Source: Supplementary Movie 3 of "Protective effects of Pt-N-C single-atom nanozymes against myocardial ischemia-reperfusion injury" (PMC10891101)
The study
The authors made a platinum single-atom nanozyme (PtsaN-C) that breaks down reactive oxygen species, and test it in cultured heart cells and in mice in models of myocardial ischaemia/reperfusion injury. In culture the model is oxygen-glucose deprivation then reoxygenation (OGD/R).

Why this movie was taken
It is one of four films of contractile activity in primary neonatal rat cardiomyocytes (NRCMs), isolated from 1 to 3 day old Sprague-Dawley rats: unstimulated, PtsaN-C alone, OGD/R (this film), and OGD/R with PtsaN-C. The OGD/R protocol, described for the H9C2 cell line, is 8 h in 0.1% oxygen in serum-free, glucose-free medium, then 12 h in complete medium in normal oxygen; it is presumably the same here. Single grey panel, apparently transmitted light, no fluorescent marker; related stills are said to be from a confocal microscope. 49 frames, 1024 by 1024 pixels. No clock, scale bar or labels are visible in the frames checked; frame interval and scale are not given.

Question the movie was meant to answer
What contractile activity, if any, do the cardiomyocytes show after OGD/R, for comparison with the other three conditions?

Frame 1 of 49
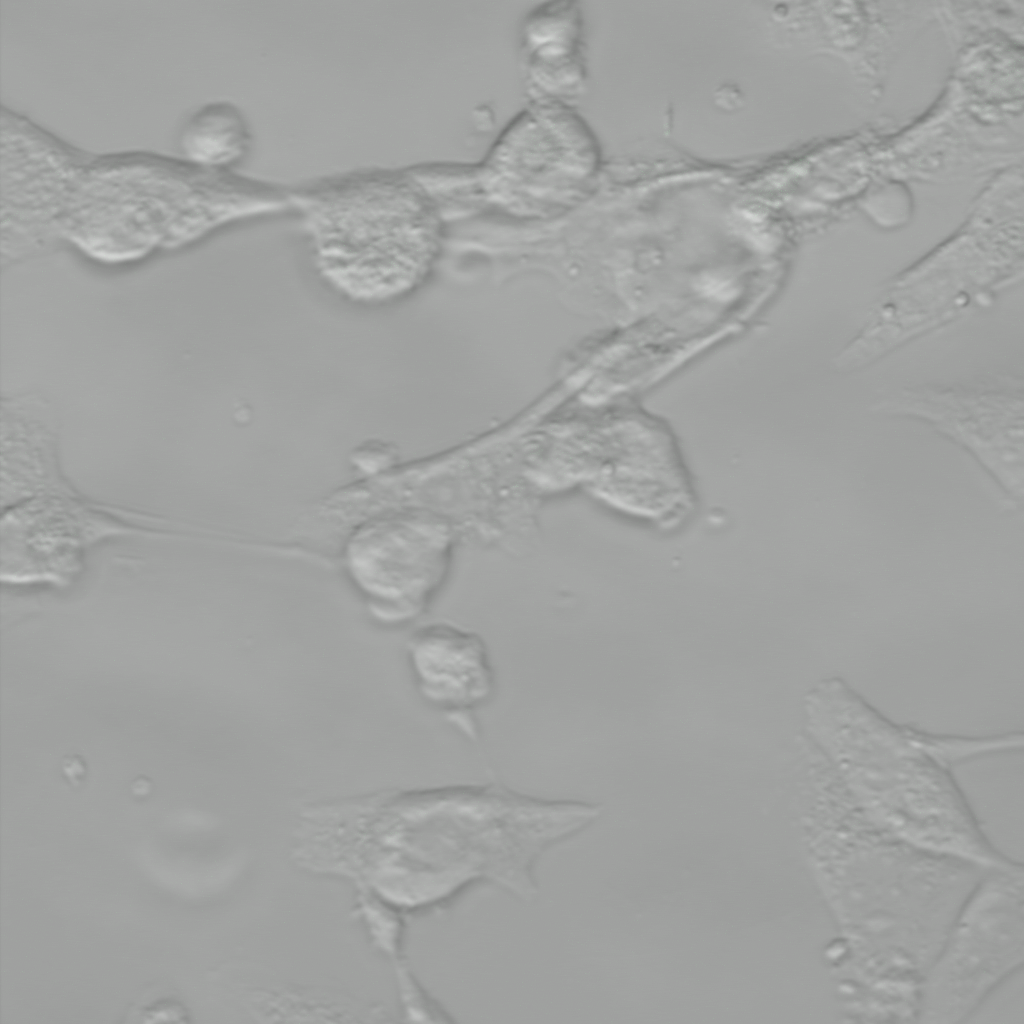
These are neonatal rat heart cells in sparse culture, filmed after oxygen-glucose deprivation and reoxygenation. Healthy neonatal cardiomyocytes fire spontaneously: depolarisation opens L-type calcium channels, calcium release from the sarcoplasmic reticulum follows, and myofibrils shorten, then relax as SERCA and the sodium-calcium exchanger clear the calcium. Gap junctions can synchronise touching neighbours. Deprivation drains the ATP behind this cycle, and reoxygenation is known to bring a burst of mitochondrial reactive oxygen species and calcium overload, which can weaken, disorder or stop beating. The film asks how much contraction survives.

The culture looks stressed but not uniformly dead. Several cells have pulled into thick, rounded bodies, some bearing smooth bulges that could be blebs, yet remain tied to neighbours by drawn-out strands. Others stay flat, granular and spread, including the spiky cell below the small rounded one, so their adhesion persists. Small free spheres are probably debris or detached cells. Rounding may reflect injury, but poorly spread, thick cardiomyocytes also occur in healthy young cultures, and the flat cells may be fibroblasts, which no marker here excludes. A single frame cannot show beating; the connected strand of cells is where transmitted pulling would be easiest to detect.

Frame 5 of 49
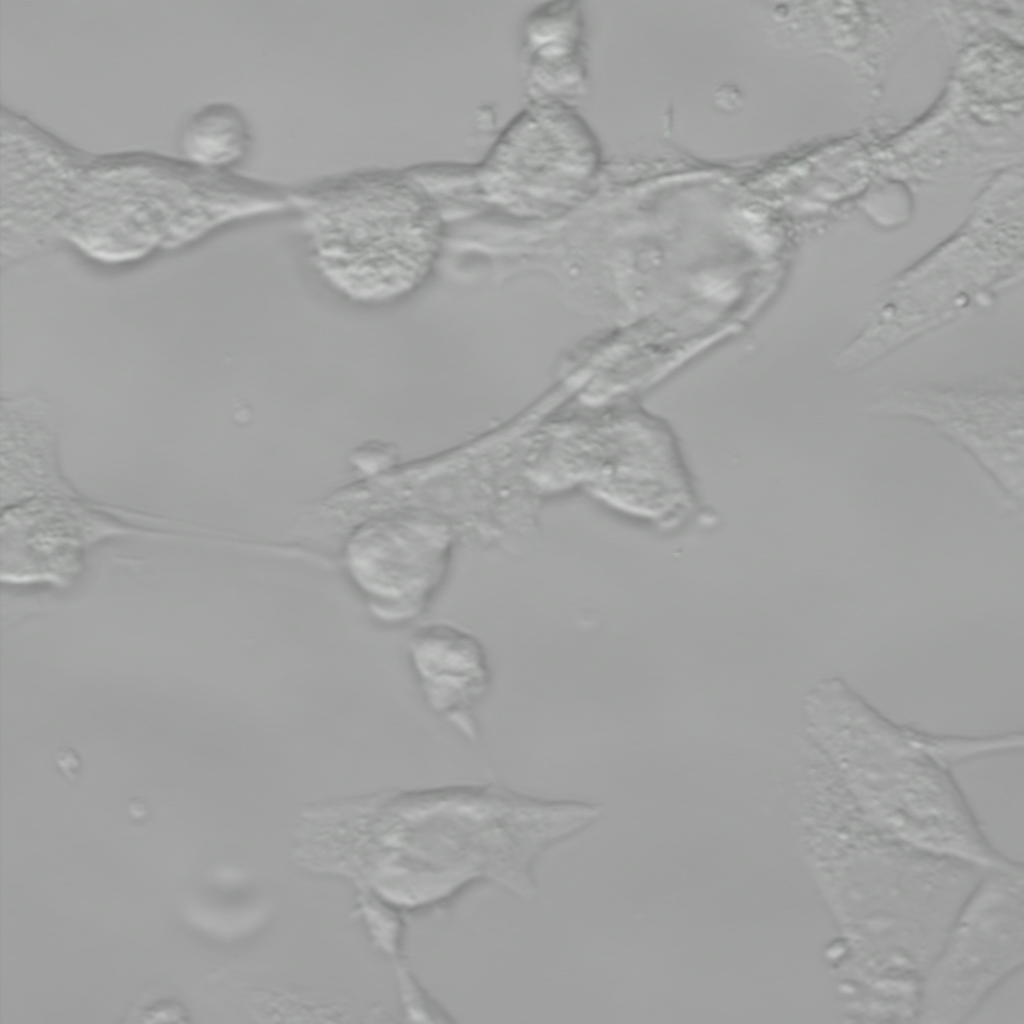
The cardiomyocytes show no resolvable beat over this interval. The linked cells hold their outlines, and the thin strands between them neither shorten nor bow, as they should if one cell were pulling on the next. Contraction is therefore absent, too small to see, or falls between beats; with the frame interval unknown, four steps cannot separate these.

The one clear cell change is in the small rounded cell with the tail. Its squarish lower side draws in step by step until the body tapers into the tail, without springing back as a twitch would. This probably reflects actomyosin remodelling of the cortex or a bleb being withdrawn, which would need ATP and suggest a living cell, though a loosely held cell rocking in moving medium could look similar.

The medium does move: small particles and a defocused body drift past, confirming that those are unattached. The sphere beside the upper strand stays put, so it is probably attached.

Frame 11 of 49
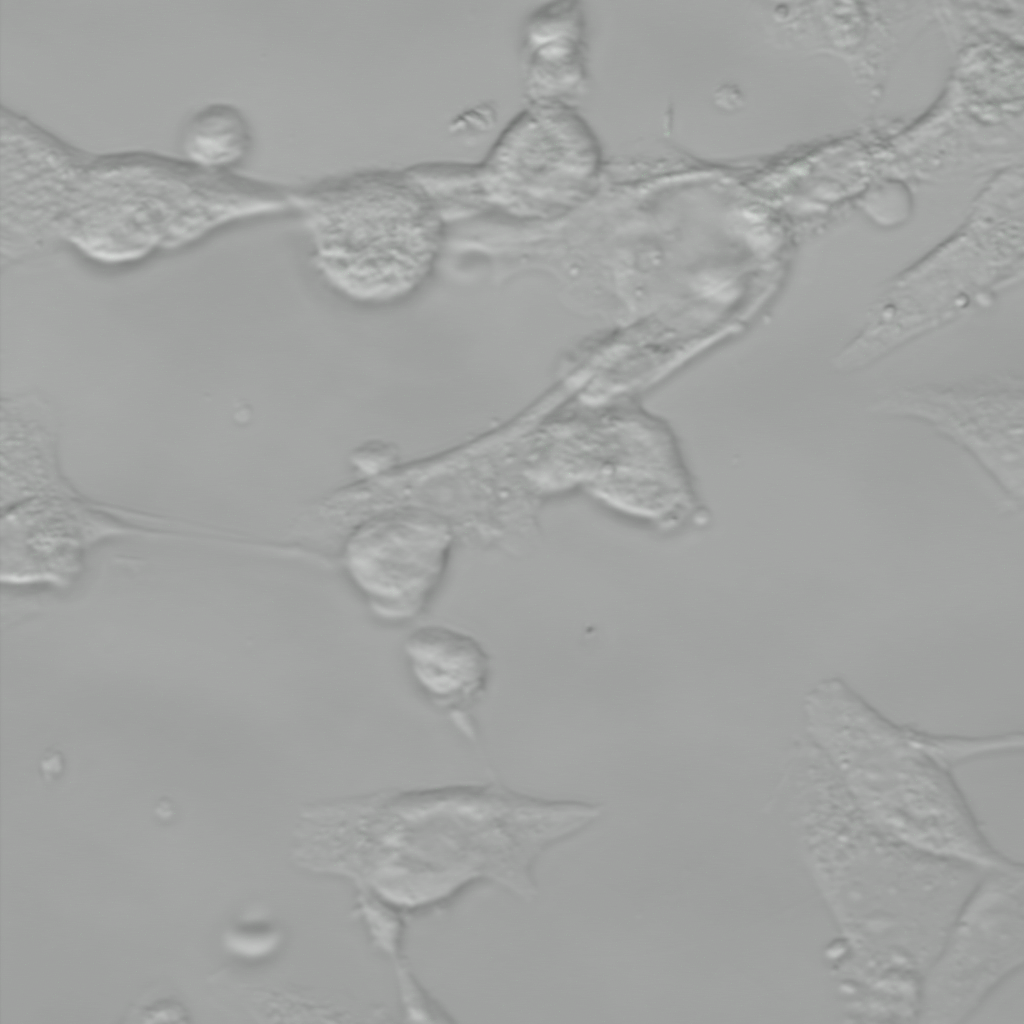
The linked cardiomyocytes give a first, very small twitch. In frame 6 only, the large rounded cell and the process on its far side draw toward each other by about 1% of that cell's diameter, then are back in place one frame later. The shift covers a narrow band, as expected if a brief contraction is caught while the image is scanned row by row, and attached structures farther along the same rows do not move, so it is not stage drift. A weak calcium-triggered shortening is the likely cause, though calcium is not imaged. The other cells and strands hold still, but this way of recording can miss twitches outside the rows being scanned.

The small tailed cell continues to remodel. Its tapered lower side draws up, one upper shoulder bulges outward, and the body ends rounder while the tail stays fixed. Because the anchor holds as the body reshapes, rocking in the medium now seems less likely than slow cortical actomyosin activity or blebbing. Either can occur in a living or a dying cell, so this is not proof of health.

The free body sharpens while adherent cells stay in focus, so it is probably settling: a detached cell or debris.

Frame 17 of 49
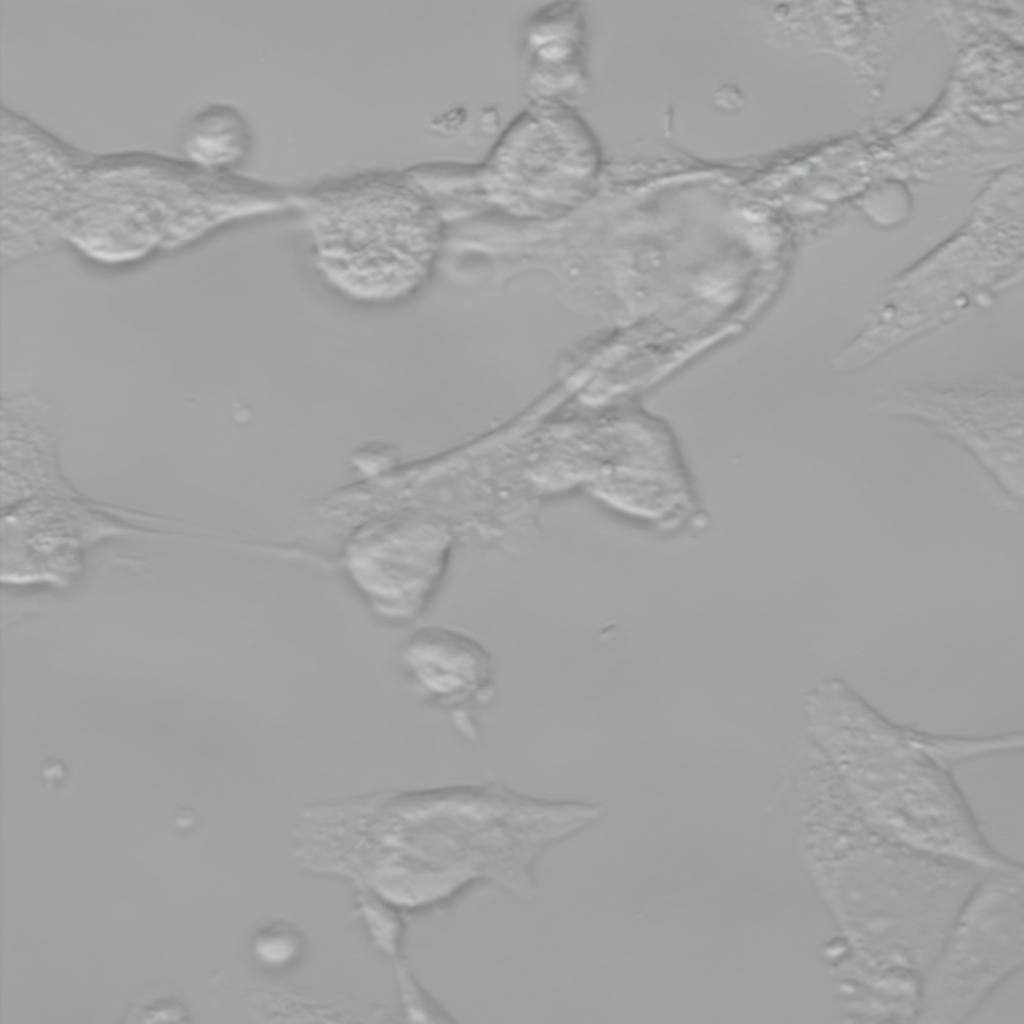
The large rounded cardiomyocyte twitches again, faintly. In frame 16 its lower half shifts by well under 1% of its diameter for a single frame and returns, while the spindle-shaped cell, the curved strand and the spiky flat cell stay still. A second weak event in the same cell makes low-amplitude contraction more likely than a chance jolt, but the row-by-row scan catches too few beats to say whether it is regular.

Slow surface activity goes on alongside. The small tailed cell stays anchored, but its lower flank beside the tail now carries a small knob and its body leans outward on that side. This fits local blebbing, in which cytoplasmic pressure pushes out membrane where the actin cortex is weak or detached, though a small protrusion is also possible. The rounded cell at the end of the long thin strand also has a smooth lower bulge, which is shrinking, as when a new cortex forms under a bleb and pulls it in.

A small free sphere drifts up to the tip of the wedge-shaped cell and touches it by about frame 15, so it arrives from the medium and does not grow from that cell. The larger free sphere keeps settling, and the loose clump near the upper rounded cell turns as unattached debris would.

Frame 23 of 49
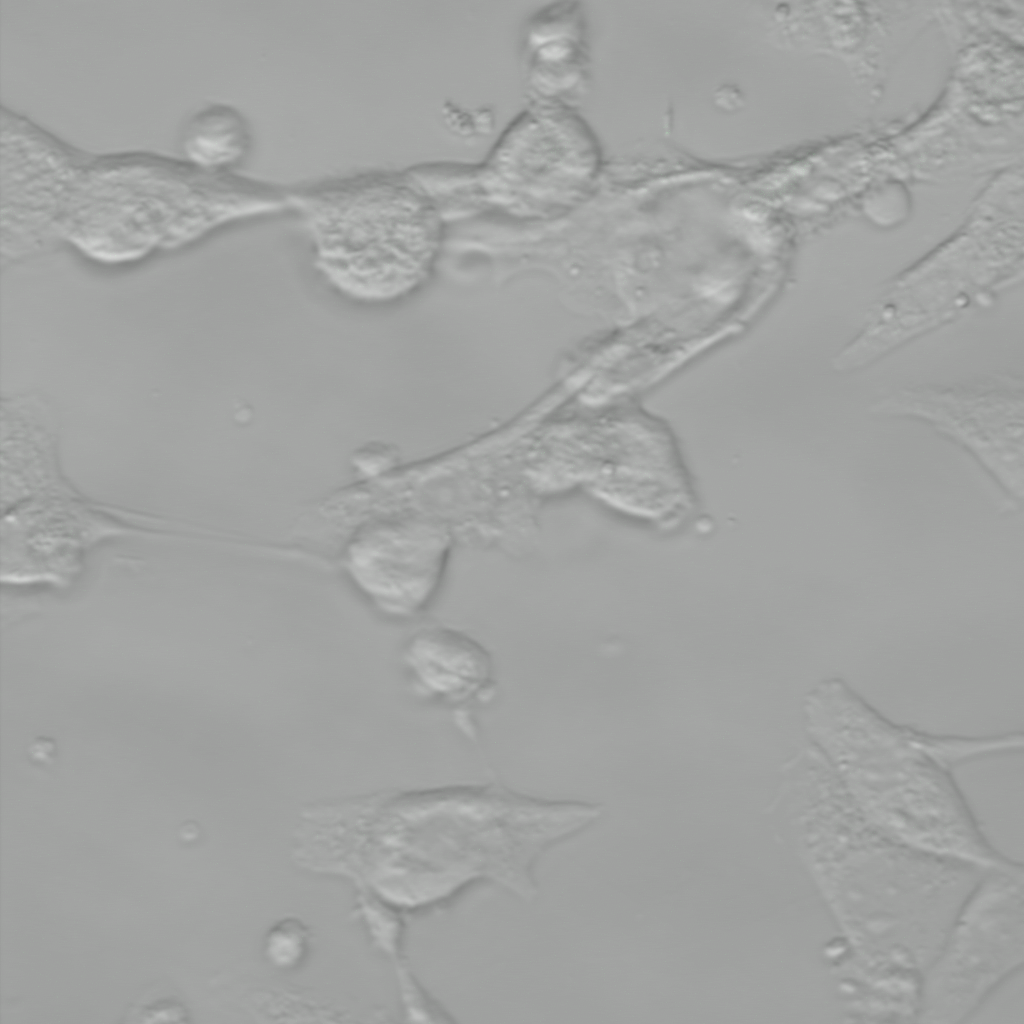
The large rounded cardiomyocyte still contracts weakly from time to time. In frame 20 it and the process on its far side again draw toward each other by about 1% of the cell's diameter and are back in the next frame, much as in frame 6. The same pair moving in the same way suggests that one excitable, weakly contractile unit survives here. The spindle-shaped cell, the spiky flat cell and the strands show no twitch, and the images do not say whether those fail to fire, shorten too little, or beat while other rows are being scanned.

The cell surface also keeps changing. The small tailed cell loses its sideways lean and rounds up again while keeping its knob and its anchor, which suggests shifting cortical tension and pressure and not sarcomere shortening. The rounded cell at the end of the long thin strand smooths away the last of its lower bulge, so part of its cortex has probably been rebuilt and drawn in.

The small sphere beside the wedge-shaped cell sits slightly farther from its tip. Having drifted in from the medium, it is probably a particle held loosely there. Other free spheres drift too and report the medium, not cell activity.

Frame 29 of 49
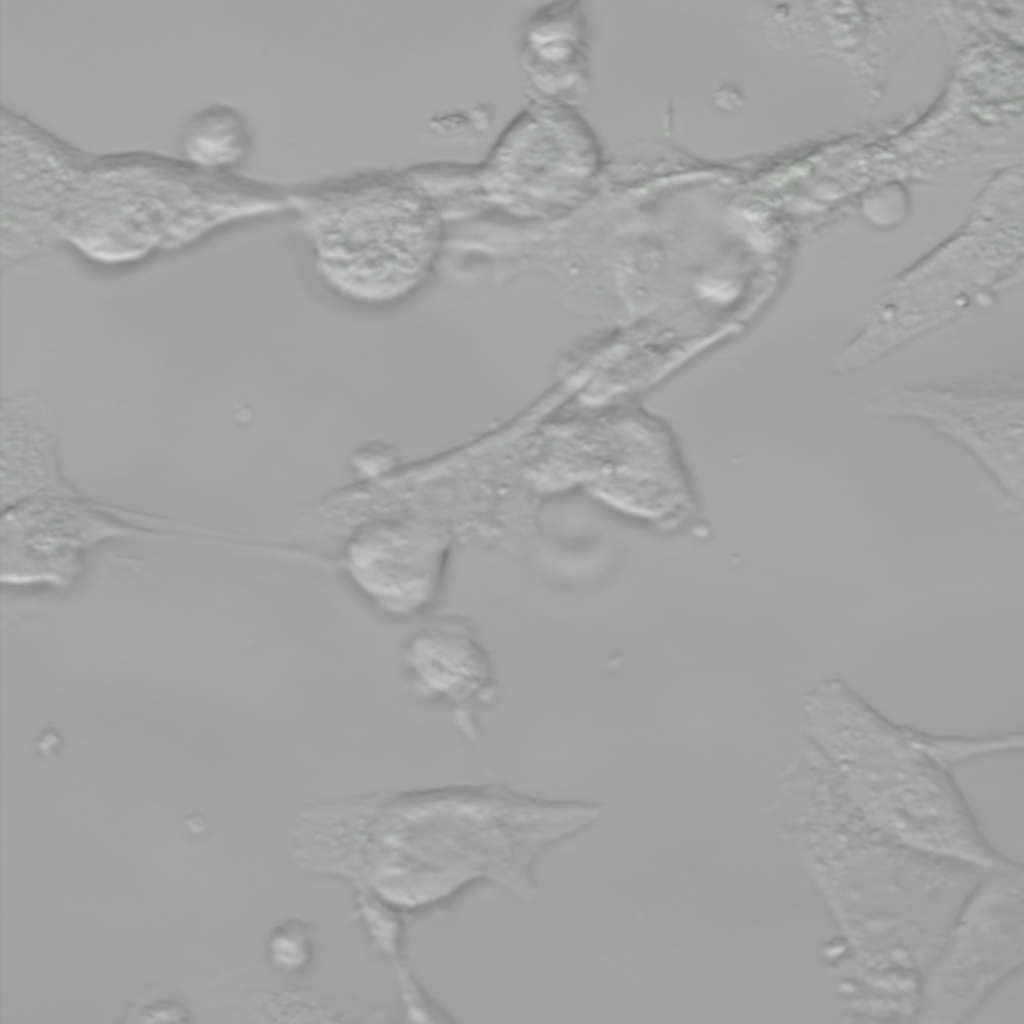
The large rounded cardiomyocyte shows at most a very faint twitch, in frame 28, when its lower half shifts by a fraction of 1% of its diameter and returns. It matches the earlier twitches in place and direction but is near the limit of detection. The other linked cells and their strands show no shortening and recovery, while slow surface changes continue.

The small tailed cell now raises a pale, smooth cap on the side away from its tail, with the granular body beneath it and the tail and knob still in place. This looks like a fresh bleb, where membrane lifts off the actin cortex and fluid fills it before organelles enter. It strengthens the blebbing reading, but blebs occur in both stressed living and dying cells.

Within the flat cell framed by the curved strand, a bright patch gradually becomes a compact, rounded body, possibly a swelling vacuole, a surface bleb or a sphere settling on top. The small sphere at the wedge-shaped cell's tip shifts about without leaving, as a weakly held particle would.

The ring beside the wedge-shaped cell tightens and sharpens step by step, more like a sphere sinking into focus than a bleb growing from that cell.

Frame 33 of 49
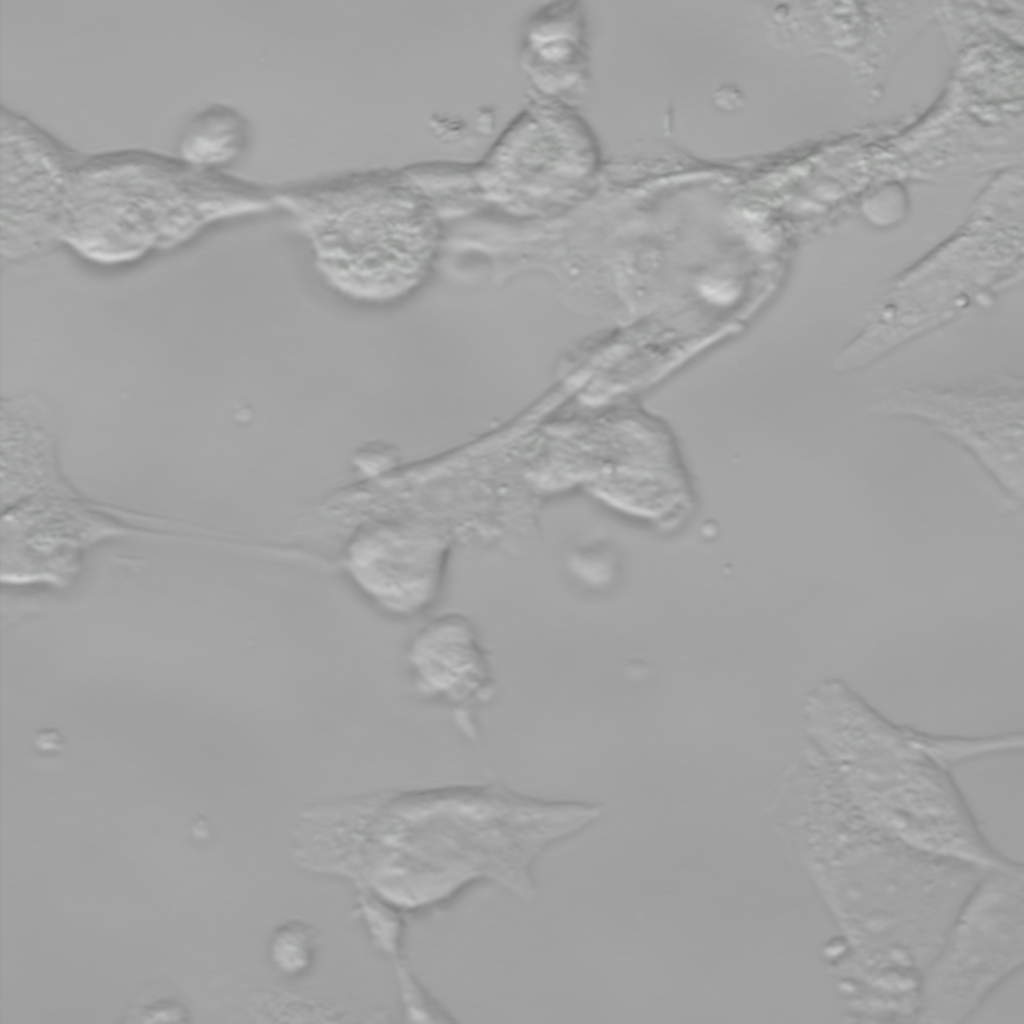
A much stronger contraction now pulls on the chain of linked cardiomyocytes. In frame 33 the spindle-shaped cell, its outer neighbour and the sphere stuck to them all jump outward, away from the large rounded cell, after holding still through the preceding frames. The spindle cell's body moves by 3 to 4% of its length and its outer neighbour by slightly less, so the pull comes from that side of the chain, perhaps partly from beyond the field. The pinched junction follows, the near shoulder of the rounded cell is drawn out, and the cell beyond it shifts slightly the same way. Cells elsewhere stay put, so this is not stage drift. Calcium-triggered sarcomere shortening is the likely cause, but without visible relaxation a contracture or a slipping adhesion remains possible.

In the same frame the lower margin of the spiky flat cell, near where its process leaves, twitches very slightly. If real, a second cell is active, and it would be a cardiomyocyte and not a fibroblast.

The tailed cell grows taller and narrower as granular contents occupy more of its pale cap, consistent with cytoplasm entering a bleb. The small sphere near the wedge-shaped cell moves slightly farther from its tip, so it is not held firmly.

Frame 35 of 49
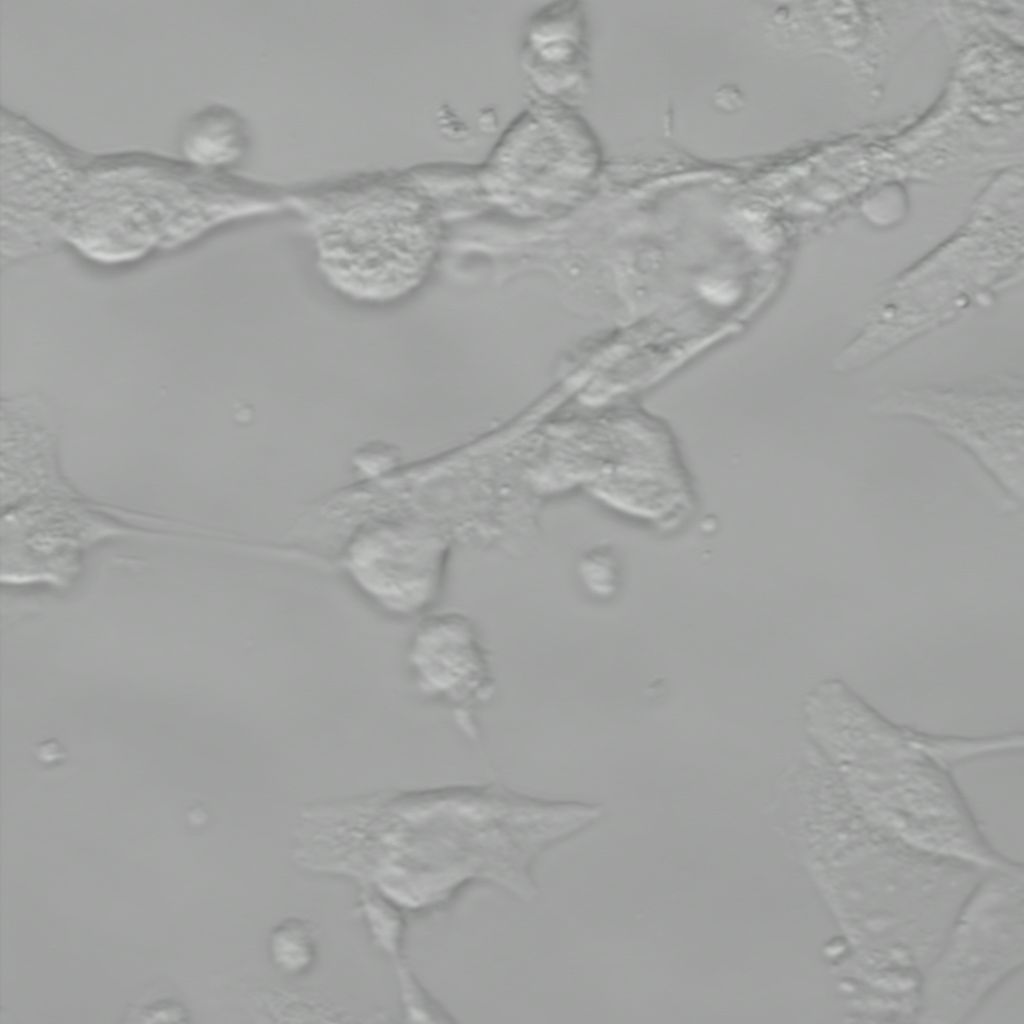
The chain relaxes, which makes the earlier jump look like a real contraction. By frame 34, one step after the pull, the spindle-shaped cell, its outer neighbour and the junction have moved back about four fifths of the way, and the large rounded cell and the cell beyond it have returned too. Frame 35 adds no further return. Pull and recoil therefore fit within about one frame, as calcium-triggered shortening followed by calcium removal and elastic recoil would, although calcium is not imaged. The small remaining offset suggests that an adhesion slipped or that some tension persists. Movement along the chain shows that tension passes between the cells; it need not mean electrical coupling.

The spiky flat cell now contracts clearly. In frame 35 its lower margin and the root of its process draw in toward the cell body, by about 1% of the cell's length, while its outlying tips hold. Because margin, process and interior deform together and nearby free particles do not follow, this is active shortening and not drift. At least two separate groups of cells can therefore still contract after OGD/R, and this flat cell is probably a cardiomyocyte.

